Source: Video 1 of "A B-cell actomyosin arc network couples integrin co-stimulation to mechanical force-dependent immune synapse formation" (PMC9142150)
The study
The authors use super-resolution imaging of mouse primary B cells spread on activating surfaces to ask how F-actin is arranged at the synapse (the contact face), with or without ICAM-1, the ligand of the B-cell integrin LFA-1. They divide the synapse into an outer (dSMAC), a medial (pSMAC) and a central (cSMAC) zone; these are not marked in the frames.

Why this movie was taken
It shows the condition without ICAM-1. Live primary mouse spleen B cells sit on glass coated with anti-IgM only, which engages the B-cell receptor. Green is GFP-F-Tractin, a live reporter of F-actin. Two panels, apparently different cells: left, 1A, Airyscan (about 140 nm resolution); right, 1B, TIRF-SIM (about 100 nm). One frame every 3 s; the printed clock, read as min:s, runs 00:00 to 03:00, although the caption says 120 s. Playback 10 fps. Scale bars 5 µm.

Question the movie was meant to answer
How is F-actin organised across the contact face of a B cell stimulated through its receptor alone, and how does it change over time?

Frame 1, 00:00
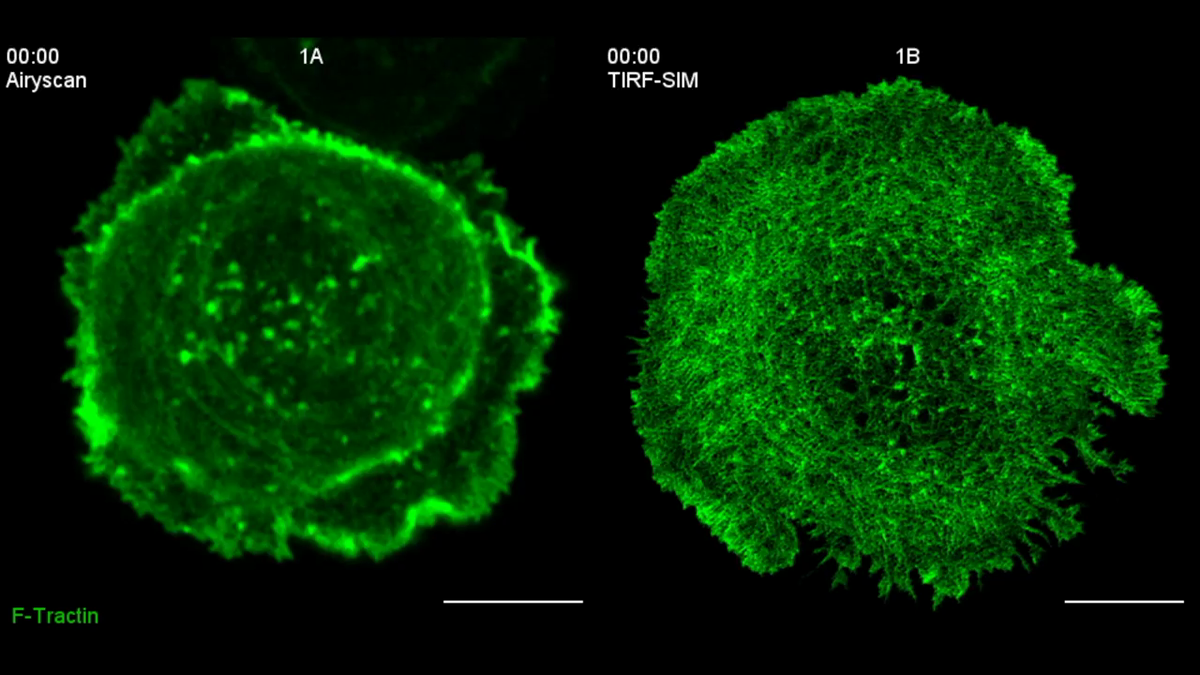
These mouse B cells have gripped the anti-IgM glass through their B-cell receptors and spread far beyond a resting cell's width, to roughly 17-22 µm. In B cells generally, receptor signalling drives Arp2/3-branched actin to polymerise against the edge membrane, while retrograde flow, and in some conditions formin-made filaments pulled by myosin II, carries material inward and helps gather antigen-bound receptors centrally. ICAM-1 is absent, so the movie probes which of these networks the receptor organises without LFA-1 engagement.

Both cells are already well spread. In the Airyscan cell, F-Tractin is enriched along a serrated, lobed margin, probably lamellipodial actin, and in a band set inward from much of it. That band may be dense cortex or a fold where the cell body rises from the glass, which this optical section could include. Inside it, F-actin is sparser: faint curved bundles run roughly parallel to the edge, a few resembling arcs, and actin puncta of unknown identity gather toward the centre.

The TIRF-SIM cell, imaged only close to the glass, shows a fine meshwork across most of the contact, thinning centrally into actin-poor gaps. Its margin combines broad lobes with spiky stretches, which could be filopodia or retraction fibres. A single frame cannot show flow or turnover.

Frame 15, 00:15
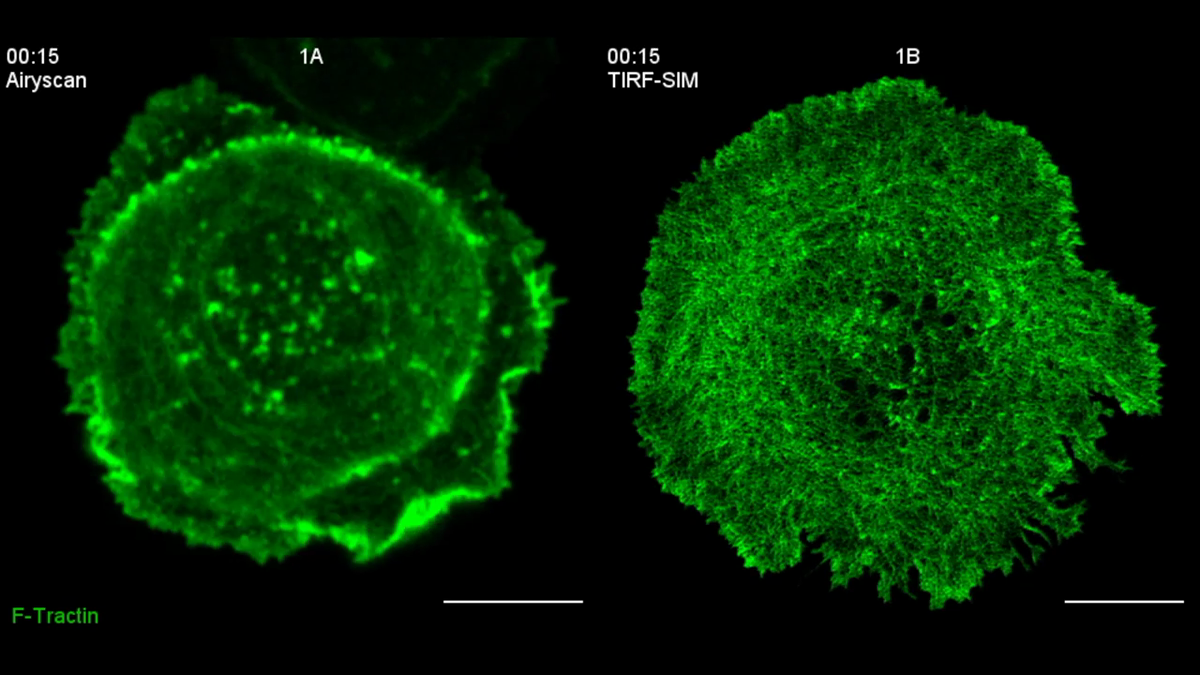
Both B cells keep remodelling actin at the edge while holding most of their spread area, so a dynamic margin does not need ICAM-1. In the Airyscan cell, part of the margin switches from a broad, diffuse F-actin fringe to a thin, dense rim: one lobe loses its rounded outline, its border with the neighbouring lobe pulls inward by about half a micrometre, and F-actin condenses into a wedge along its lower edge. This is probably a stall or local retraction, with the edge compacting or folding upward, though contraction and reduced Arp2/3 assembly cannot be separated. The inset band stays nearly in place over these 15 s. Central puncta persist overall, but individual ones brighten, appear or fade.

The TIRF-SIM cell already shows sustained retrograde flow: its meshwork moves inward all round the cell, at about 1 µm/min near the edge and 0.5 µm/min midway, and hardly moves in the centre. The edge mostly holds its place against this flow, so new actin, probably Arp2/3-branched, must be assembling there at a similar rate. Assembly outpaces flow in the notch beside the lower lobe, which fills by 0.5 µm or more, and a little in the notch above the side lobe. The central actin-poor gaps stay where they are.

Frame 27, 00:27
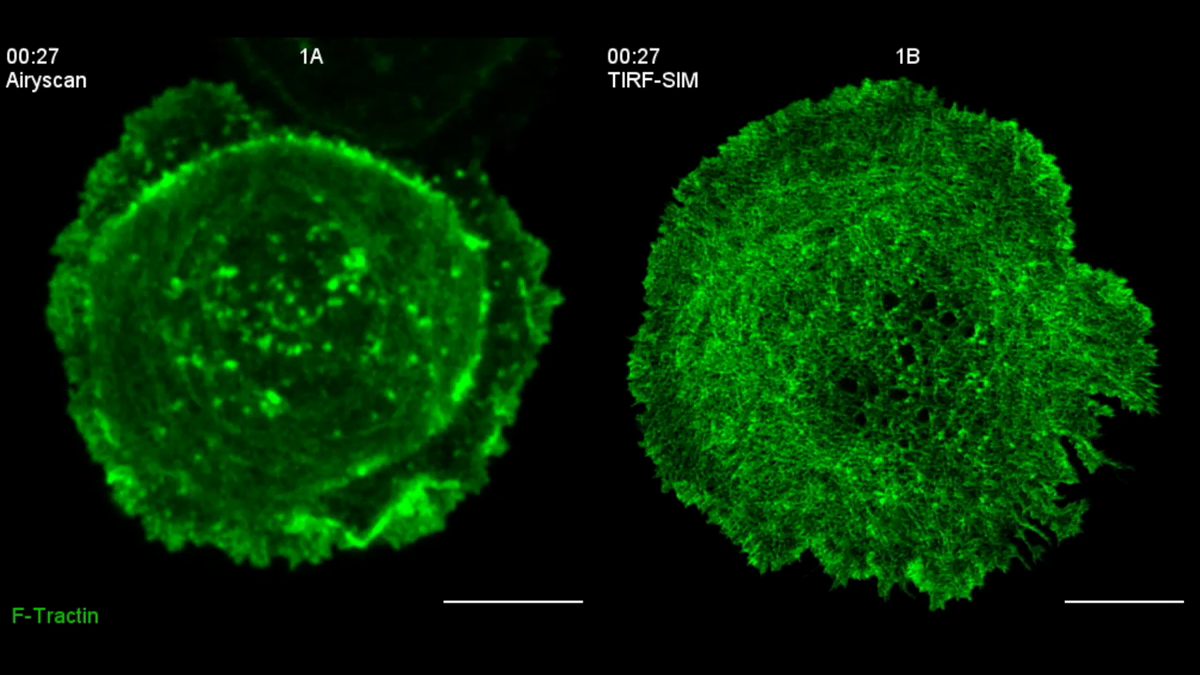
The Airyscan cell resumes protrusion where its edge had stalled, so a local stall-and-regrow cycle can run within tens of seconds without ICAM-1. A thin, serrated F-actin fringe first creeps past the dense rim, then fills the notch between lobes, gaining about 1 µm in 12 s. The old rim stays roughly in place as a fading inner ridge, so the new fringe is probably fresh Arp2/3-branched actin assembling ahead of it rather than the compacted edge unfolding, though a raised ruffle settling onto the glass could contribute. The opposite margin advances too, by roughly half a micrometre. Actin texture in the outer part of the cell moves inward at about 0.5 µm/min, so protrusion and retrograde flow run together. The inset band holds its position, and faint concentric bundles inside it are now easier to see; they may be arcs, but they are too slow to show travel over 12 s. Central puncta persist as a population while individual ones regroup.

The TIRF-SIM cell fills notches between spikes along its lower margin with meshwork, while the gap beside its side lobe keeps its retraction-fibre-like strands. Inward flow continues in the outer and middle meshwork and fades before the centre, where the actin-poor gaps hold their places.

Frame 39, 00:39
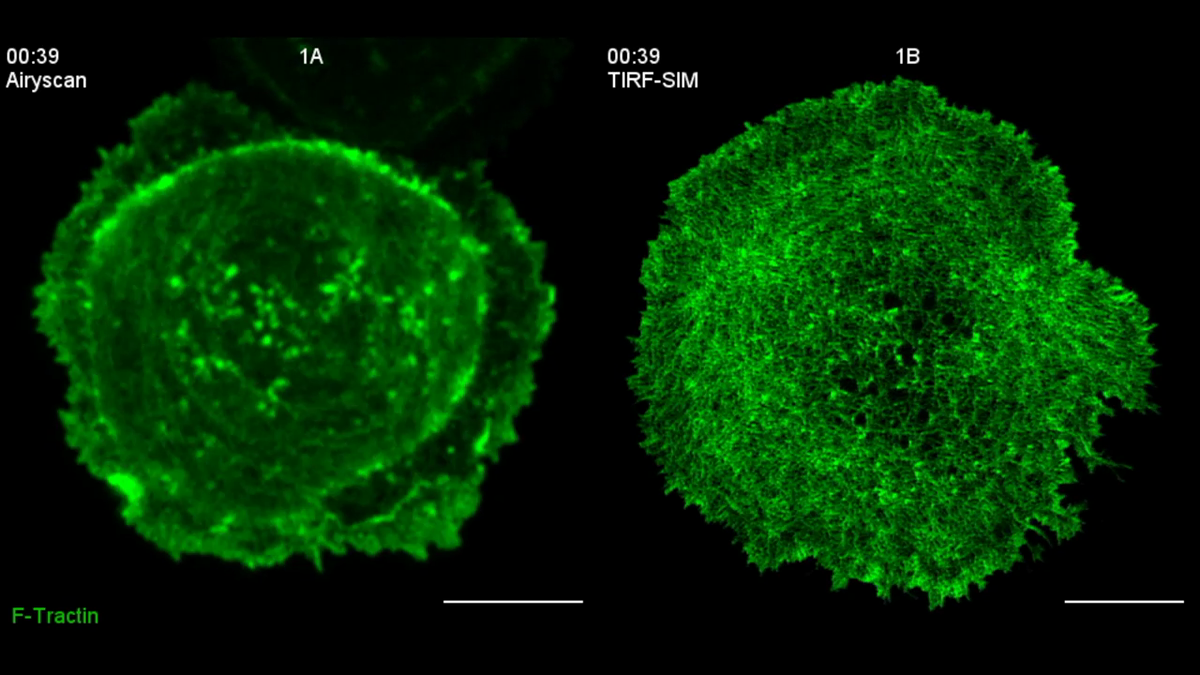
The Airyscan cell completes its regrowth here and begins to compact its edge elsewhere, so B-cell receptor signalling seems to set protrusion locally rather than around the whole rim at once. In the recovering lobe, the dense F-actin wedge thins to a faint inner ridge while a serrated fringe fills the sharp notch below it. That fits old actin disassembling behind newly branched actin, although a ruffle flattening onto the glass could look similar. On the opposite lower flank, F-actin condenses at a step in the margin, perhaps the start of another stall, while the side edge above it advances slightly. The inset band stays put.

Central actin foci also turn over: one compact, briefly ring-shaped cluster opens into short strands and smaller dots, so these foci are not fixed structures.

The TIRF-SIM cell fills part of the gap between its retraction-fibre-like strands with meshwork. Some central actin-poor gaps shrink, so the network is remodelling there too, without clearing the centre.

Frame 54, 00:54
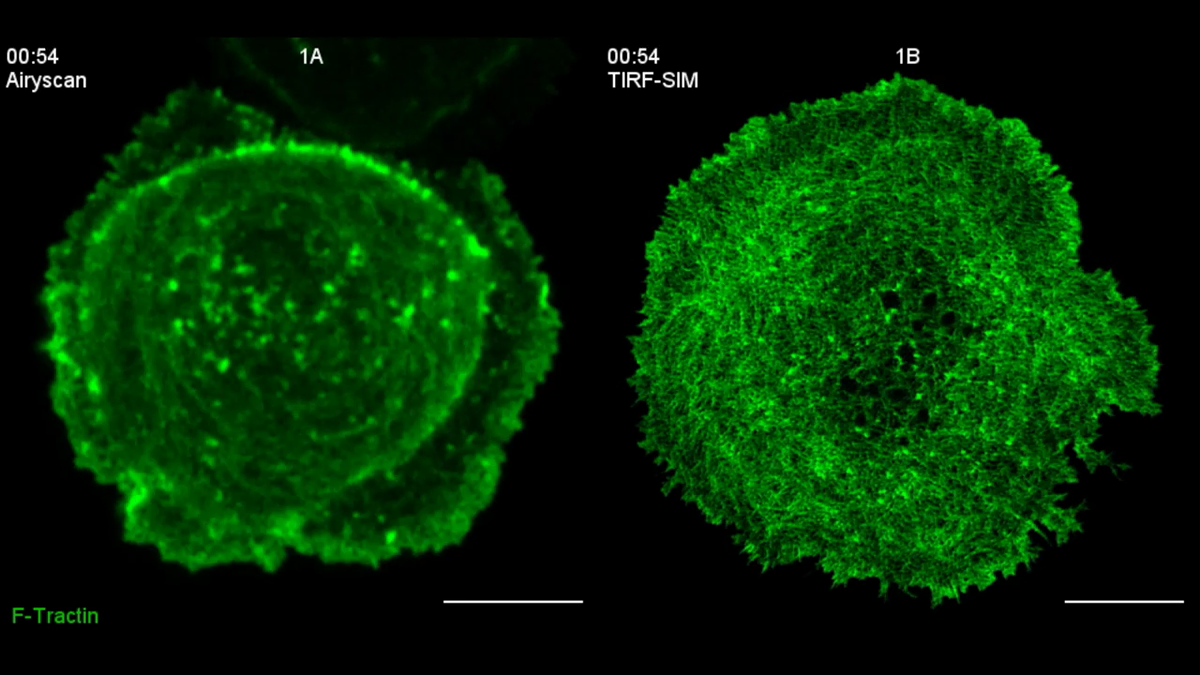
The Airyscan cell runs a second stall-and-regrow cycle on the lower flank flagged earlier, supporting local control of protrusion. The lobe below the condensed F-actin pushes outward by roughly half a micrometre while the dense patch lags, bending into a hook around a notch. By 00:54 the hook has loosened into diffuse meshwork and the notch is shallower, probably because compacted actin disassembles as new branched actin fills in; a fold flattening onto the glass remains possible. Meanwhile the side margin above gains new dense spots, and the recovered lobe opposite loses most of its leftover inner ridge.

Inside the steady inset band, curved bundles stand out more clearly, strengthening the case for arcs. Near this active flank they stay almost still, unlike the fringe outside them, whose texture flows inward. Some central foci break up while one cluster collapses into a single dot.

In the TIRF-SIM cell, some central gaps widen and others narrow without moving. The cell keeps nearly the same area, yet its outer meshwork flows inward at about 1 µm/min throughout, so a steady outline here means that assembly at the edge balances retrograde flow.

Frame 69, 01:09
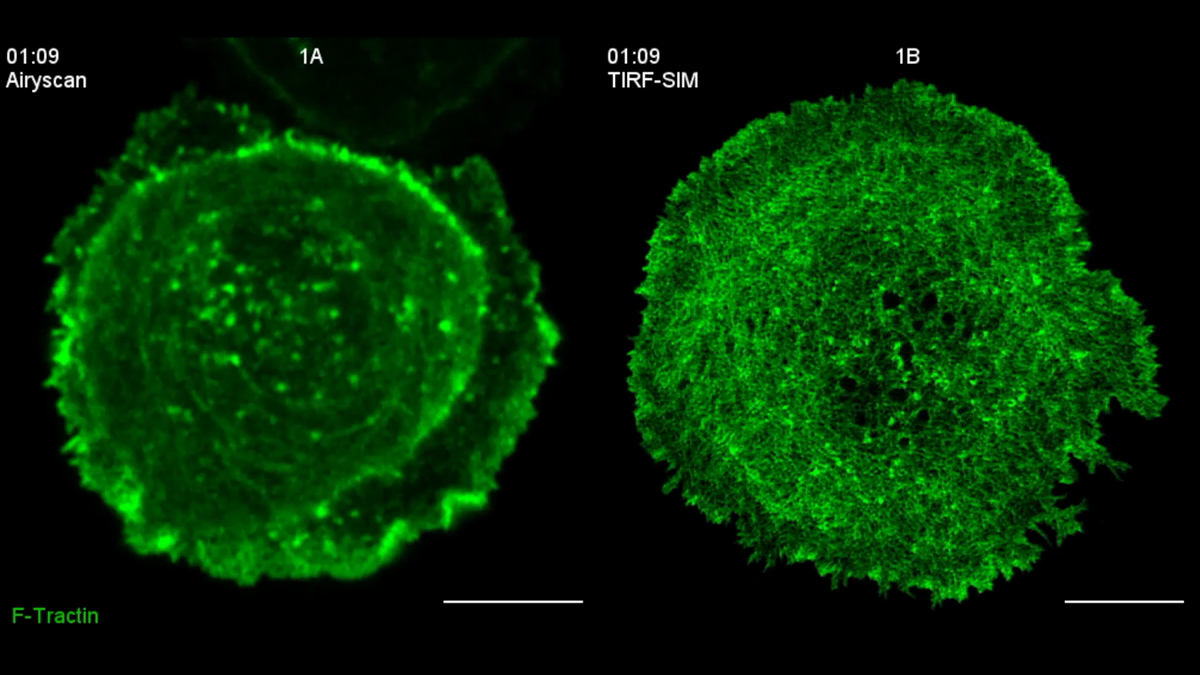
The Airyscan cell begins another stall on the lobe that recovered earlier, so edge cycles can repeat on one flank, here roughly 50 s apart. The lobe's diffuse F-actin fringe narrows into a dense, jagged rim, clearest from 01:06, and its corner draws inward, probably as Arp2/3-driven extension slackens and the edge compacts, contracts or folds up. Meanwhile, the neighbouring lower margin fills its notch by about 01:00 and then advances further, gaining roughly 0.5-1 µm, so protrusion and withdrawal coexist within a few micrometres. On the far lower flank, the loosened hook becomes dense again as its step smooths, so that patch had not fully disassembled.

The inset band and the curved bundles near the lower flank hold their positions over these 15 s. Central foci regroup, and several lengthen or merge into short streaks.

The TIRF-SIM cell turns part of its lower flank into a dense F-actin band parallel to the edge. The broad lobe there has drawn back, and from about 00:57 the band stands out behind it and moves inward at about 1 µm/min. It may be a compacted, stalled edge carried in by retrograde flow, or the start of an arc-like bundle. The main central gaps stay fixed.

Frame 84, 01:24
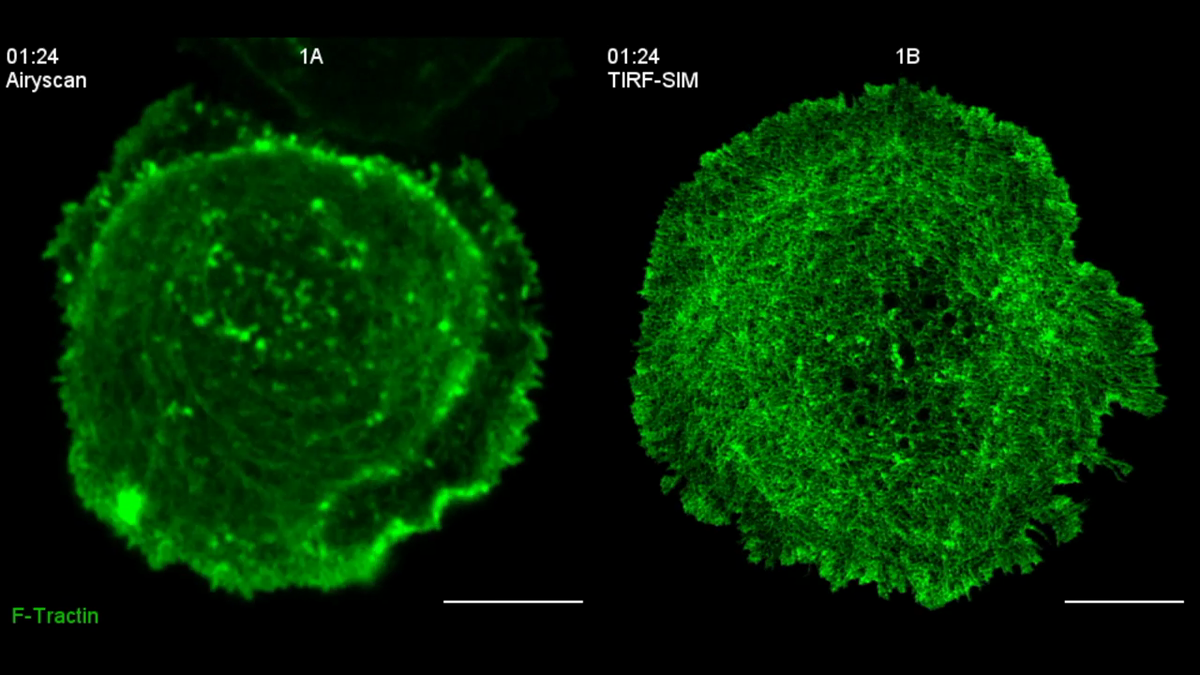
The Airyscan cell continues its local edge cycling. On the lower flank, one dense patch compacts into the brightest F-actin focus in the cell while its smaller neighbour disperses by 01:15. The focus barely moves as a serrated fringe grows roughly 0.5 µm beyond it, so new actin, probably Arp2/3-branched, assembles outside a compacted remnant or fold. The side margin above loses its dense spots and retreats slightly. On the opposite flank, the stalled lobe stays stalled: its dense rim persists and lengthens along the edge by 01:24.

The inset band keeps its position but dims and becomes patchy, while curved bundles inside it multiply and sharpen. This strengthens the case for arcs, though a small focus drift could contribute to both changes. A nearby pair of puncta stays still, giving no sign of inward transport on this side of the cell.

The TIRF-SIM cell starts new small lobes on its lower flank outside the dense edge-parallel band, which stays sharp as it sits farther from the edge. The cell thus rebuilds a lamellipodium in front of older, compacted actin. Its central gaps change shape in both directions but not position.

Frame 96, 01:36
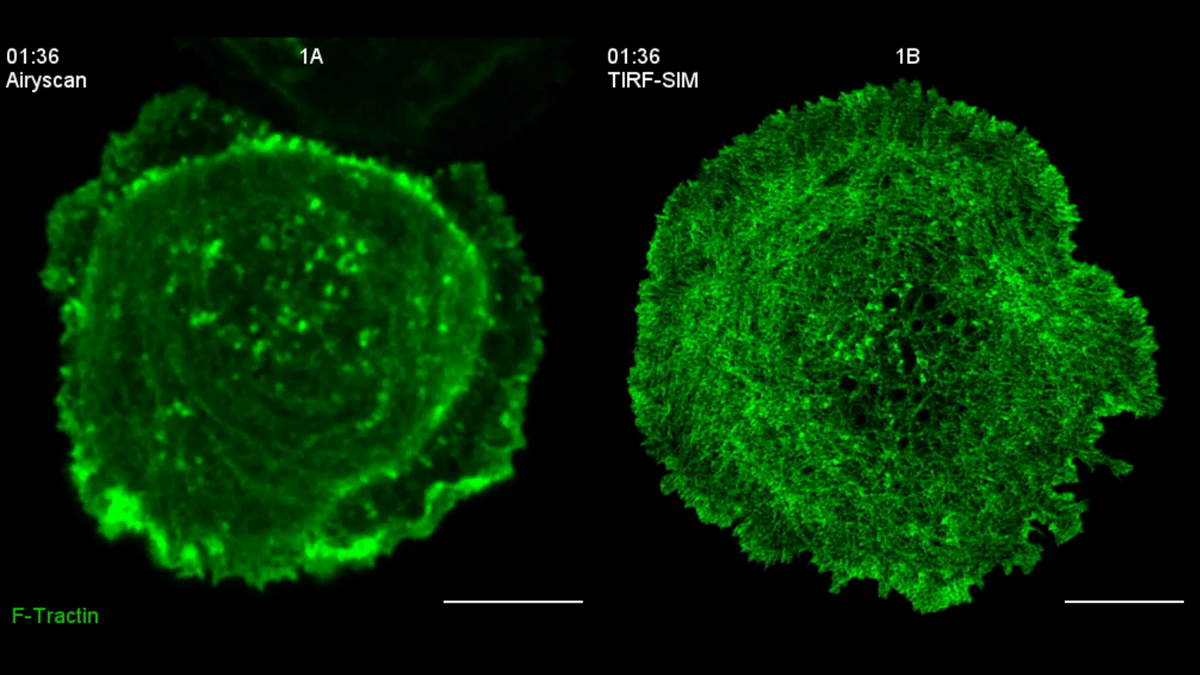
The Airyscan cell swaps which parts of its margin protrude. The previously stalled flank regrows as its corner pushes out by just under 1 µm and the notch above it fills, while small lobes on the opposite upper flank round out. At the same time, the lower margin's diffuse F-actin fringe breaks into dense clumps behind a jagged edge from about 01:30, probably as lamellipodial actin compacts, contracts or folds while extension slackens. The bright lower-flank focus roughly doubles in area, reaches the edge and sends a short dense extension toward these clumps, so the fringe that had grown beyond it was short-lived.

The inset band becomes thinner and more continuous, so its earlier patchiness was reversible. Curved bundles persist inside it, and the nearby puncta pair still shows no clear inward travel. The central chain breaks into separate dots and small ring-like foci.

In the TIRF-SIM cell, the dense edge-parallel band on the lower flank moves a few tenths of a micrometre farther in as the new lobes outside it merge, while the lowest margin also advances. A central F-actin streak breaks into foci beside actin-poor gaps, some of which widen: the centre remodels without emptying.

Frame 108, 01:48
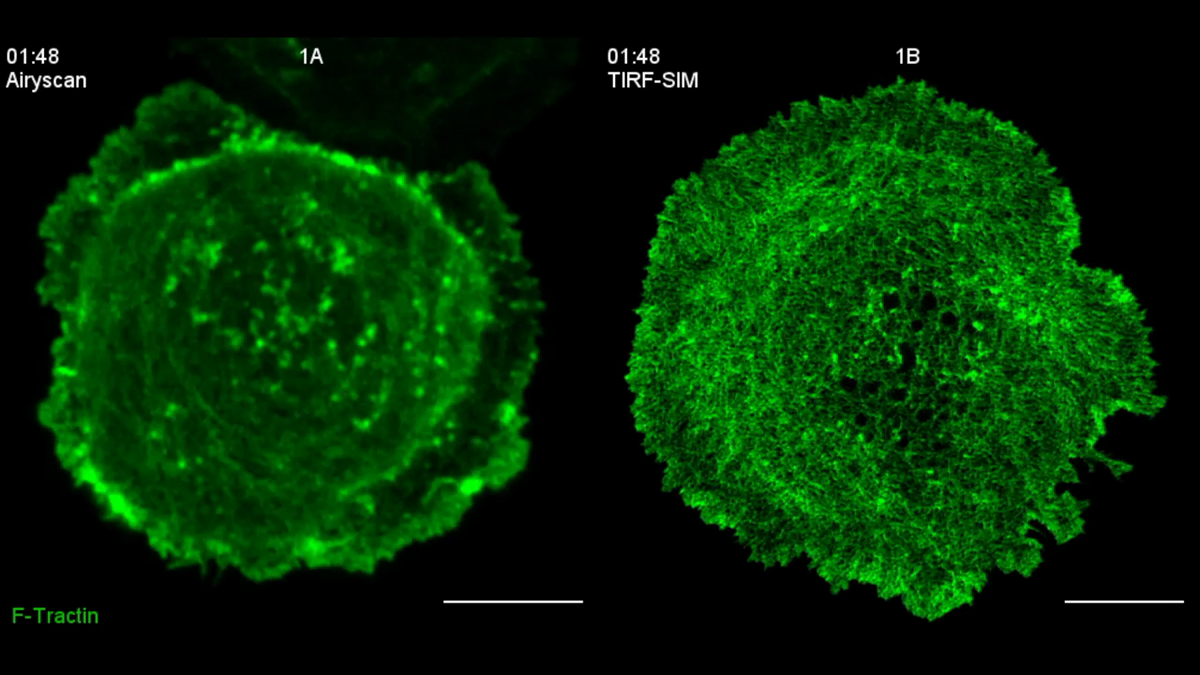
The Airyscan cell starts to reverse the lower-margin compaction within about 12 s, so a stalled edge can again reopen quickly. The dense clumps fade from about 01:42 into a more diffuse F-actin fringe bearing a few thin, transient spikes, possibly short filopodia or strands left as the edge shifts. The brightest lower-flank focus shrinks and is drawn out into a strip hugging the margin, probably as compacted actin disassembles or a fold flattens. Just above it, a small lobe pushes out by roughly half a micrometre by 01:42 and holds. On the opposite flank, the dense rim breaks into patches while a rounded lobe bulges past it, consistent with renewed Arp2/3-driven assembly.

Inside, the long curved bundles on the lower flank and the nearby puncta pair barely move, so inward transport is negligible on this side. Central foci keep regrouping.

The TIRF-SIM cell extends part of its lower margin by roughly half a micrometre, so edge assembly locally outruns the retrograde flow, which continues at about 1 µm/min in the outer meshwork. Elsewhere it keeps its extent, and its central gaps stay in place.

